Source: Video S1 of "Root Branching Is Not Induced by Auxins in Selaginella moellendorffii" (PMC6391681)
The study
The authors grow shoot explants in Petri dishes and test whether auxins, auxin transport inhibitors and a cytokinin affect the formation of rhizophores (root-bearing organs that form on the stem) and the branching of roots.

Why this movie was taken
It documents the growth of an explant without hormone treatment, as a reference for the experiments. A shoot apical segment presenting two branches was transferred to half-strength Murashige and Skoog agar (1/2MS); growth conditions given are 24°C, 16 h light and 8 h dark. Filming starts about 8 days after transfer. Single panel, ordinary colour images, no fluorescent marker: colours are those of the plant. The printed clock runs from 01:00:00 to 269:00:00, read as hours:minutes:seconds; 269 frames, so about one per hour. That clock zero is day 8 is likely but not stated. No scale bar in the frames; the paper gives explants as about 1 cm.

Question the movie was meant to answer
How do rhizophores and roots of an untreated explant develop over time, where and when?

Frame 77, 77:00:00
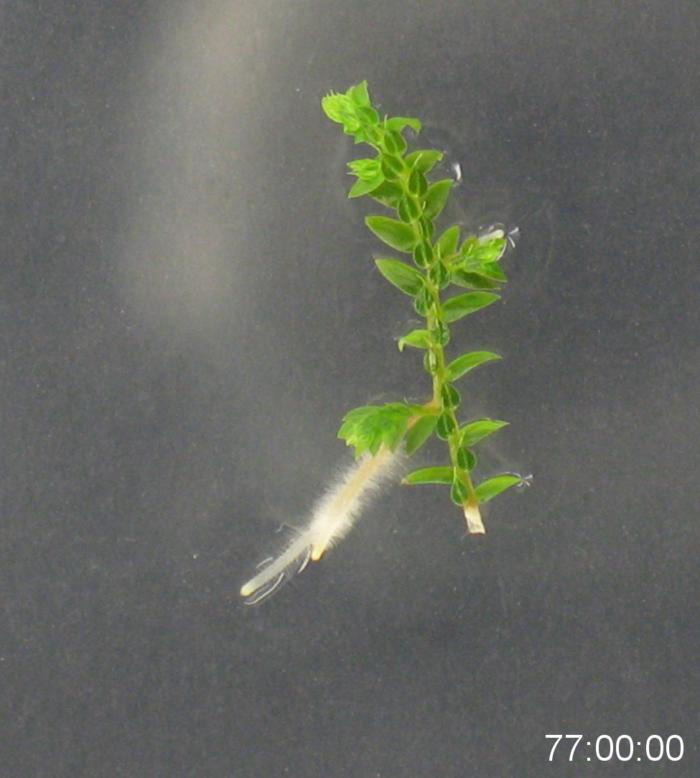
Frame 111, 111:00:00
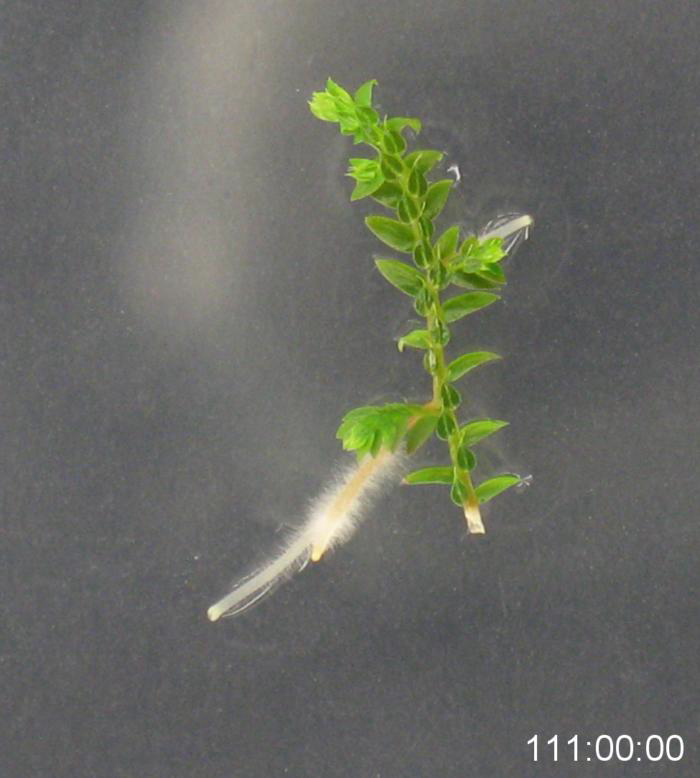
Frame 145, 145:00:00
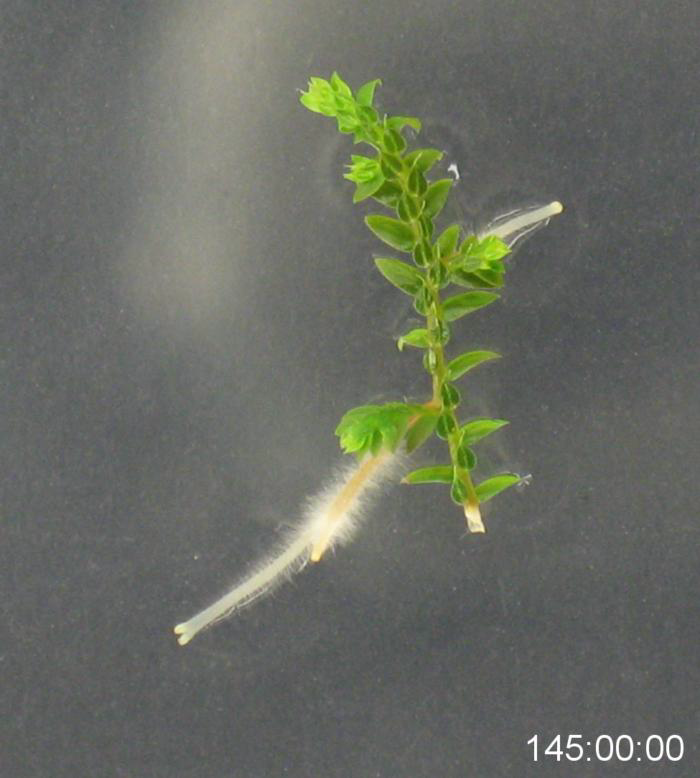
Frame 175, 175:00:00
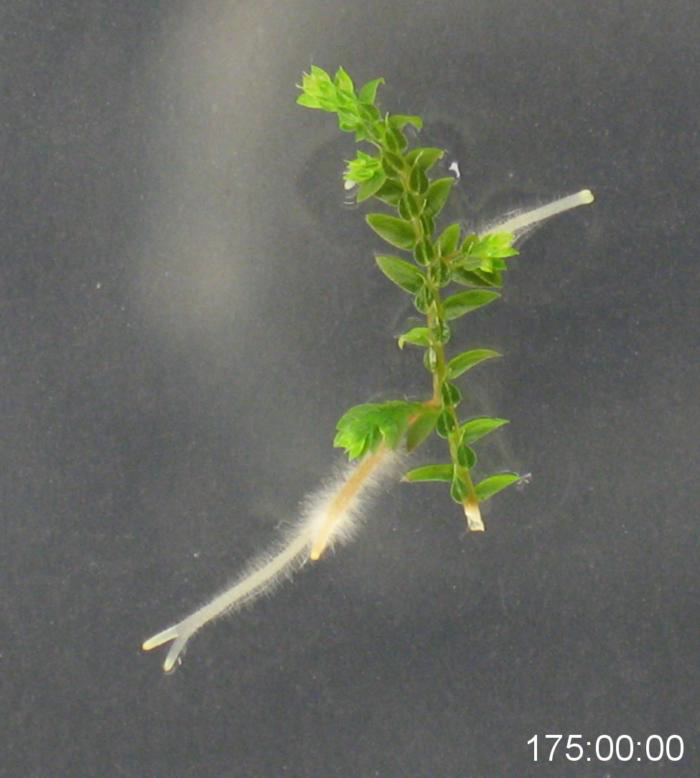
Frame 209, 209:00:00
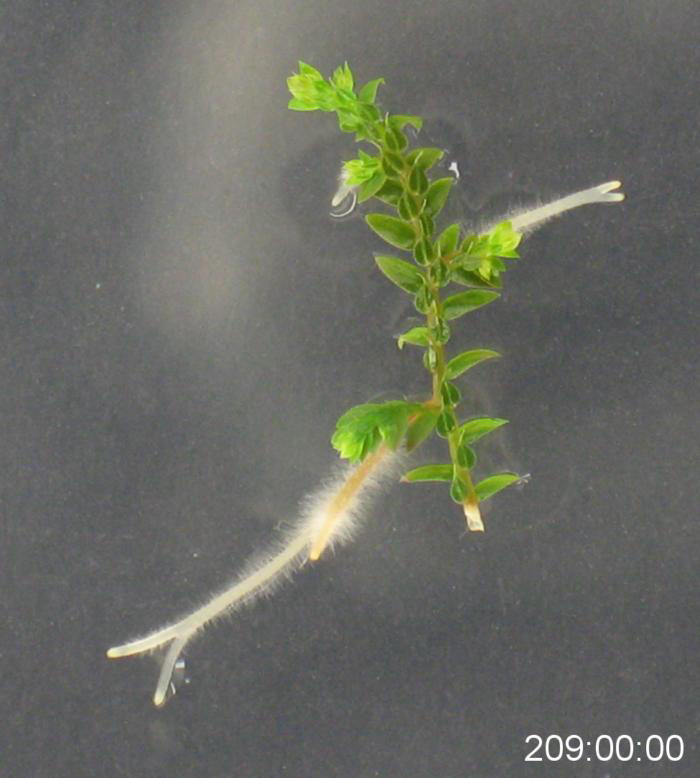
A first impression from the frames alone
Root hairs may have been present but flattened by a water film, so 'hairy' may date drying rather than root identity. Fine bright strands run along the second organ from about 77 to 161 h, while its shaft looks smooth. Around 161-177 h the strands disappear, and a fringe of free-standing hairs becomes visible over much of the same, older stretch of shaft. The third organ repeats the pattern: its base, clear of the film, is hairy, while the part bordered by curved water edges looks smooth. My notes used first visible hairs as the rhizophore-to-root marker. Hairs plastered together by capillarity, or hair growth held back under water, would make that marker late by tens of hours. The strands could themselves be hair bundles. Whether hairs existed under the film is inference.

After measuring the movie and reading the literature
Water edges beside roots; hair timing unresolved
On all three rooting organs of one plant, bright strands beside young roots look like edges of a water film that follows the growing tip; whether that film delays or hides root hairs is unresolved, because some comparisons within the movie suggest it and others do not.

The main claim, that drying rather than age makes a root look hairy, is not established. The epidermis under the film is never seen at sufficient magnification, and the tests possible here disagree.

What is firm is the nature of the strands. They flank all three rooting organs of this one plant. Beside organ 2, ridges lie ahead of the tip in 5 of 5 frames sampled from 62 to 92 h, where no shaft hair can be rooted. Beside organ 1 the strand's front keeps pace with the tip for about 50 h, then lags, while its rear nearly stops. Strands are several times longer than hairs and stand off the shaft. They are best read as light from meniscus edges. The source paper's Figure 1 shows them unlabelled.

Do hairs wait for the film to leave? Several results say no, or not only. In organ 1 the hair signal climbs smoothly through strand loss, without a sudden release. Hairs were detected before the last strand signal in 2 of 8 stretches, but after it in 5, and that count shifts with threshold. Strand-free shafts are also smooth near the tip, as on the upper daughter of organ 2. So a bare young shaft is not by itself evidence of a film.

Other results favour the reader and must stand beside these. On organ 1, strand-bordered stretches were later in 5 of 5 detector settings, by about 15-33 h in median, though never significantly (p 0.09-0.46) and with the fast strand-free stretches all on a daughter root. On organ 2 the upper side is out of age order: 91 and 127 h in two bordered stretches, 42 h in the only free stretch that scored, of six. Most telling are two sister roots of organ 1, equal in age and length. The left one, strand-free at first, became hairy in 4 of 4 older stretches. The lower one, beside a film, shows only short bumps within the wedge. Yet its opposite side, with no strand beyond the base, is barer still (0 of 10 stretches), so contact with agar or lighting may be responsible instead. At the second fork neither sister is long enough to tell.

The bumps look like short hairs, which would fit growth held back better than flattening; that is an inference from one root. Moisture is reported to pattern root hairs in flowering plants, so a lycophyte case would be an extension. First visible hairs should be used cautiously as a date for root identity: they come tens of hours behind the tip and may vary with the surface. Blotting one sister root under a stereomicroscope would decide.

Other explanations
1. Hair outgrowth held back under the film. FOR: 1 of 2 sister pairs, with short bumps inside the film wedge; organ 2 upper side; organ 1 direction; moisture patterns root hairs in flowering plants. AGAINST: the lower daughter's opposite side is bare without a strand (10 of 10 bins); organ 1 difference not significant; many strand-free bins unscored. About 0.35 as a local modifier.
2. Full-length hairs plastered down and released on drying. FOR: fringe follows strand loss in 5 of 8 organ 1 bins. AGAINST: no jump at loss; bumps under the film look short, not flattened. About 0.1.
3. The lower daughter pressed into the agar, or lit differently, so hairs are absent or unseen regardless of the strand. FOR: bare opposite side, dim surroundings. AGAINST: not testable here. About 0.3 for that root; it would remove the best support for rival 1.
4. Strands are hair bundles. AGAINST: ahead of the tip, tip-tracking, far longer than hairs. About 0.03.

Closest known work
Nearest opened: PMC12895751 (passages), a review stating that hydropatterning includes root hair differentiation in response to local water; same idea, but the passages read cover flowering plants. Left as new: only an untested hint in a lycophyte, one plant. PMC8521068 (passages): rhizophores lack cap and hairs, and these traits mark the root; the marker at issue, no film discussed there. PMC6391681 (opened): the source, strands shown and undiscussed. PMC6559876 and PMC4078807 could not be opened.

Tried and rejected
Texture index and its onset tables: contaminated by strands, tip halo and fork. Opposite sides of organ 1: detector scored only 1 of 8 free bins and 2 of 4 strand bins on the dim side. Organ 2 lower side: leaf and slanting strands score as hairs. Single 'onsets' on the lower daughter (20, 30 h) were passing strand fragments or brief, final scores 0-0.005. Organ 3, by eye only: hairy base is also its oldest part. Millimetres omitted, scale uncertain. My first draft leaned on maturation more than the sister-root test now allows.

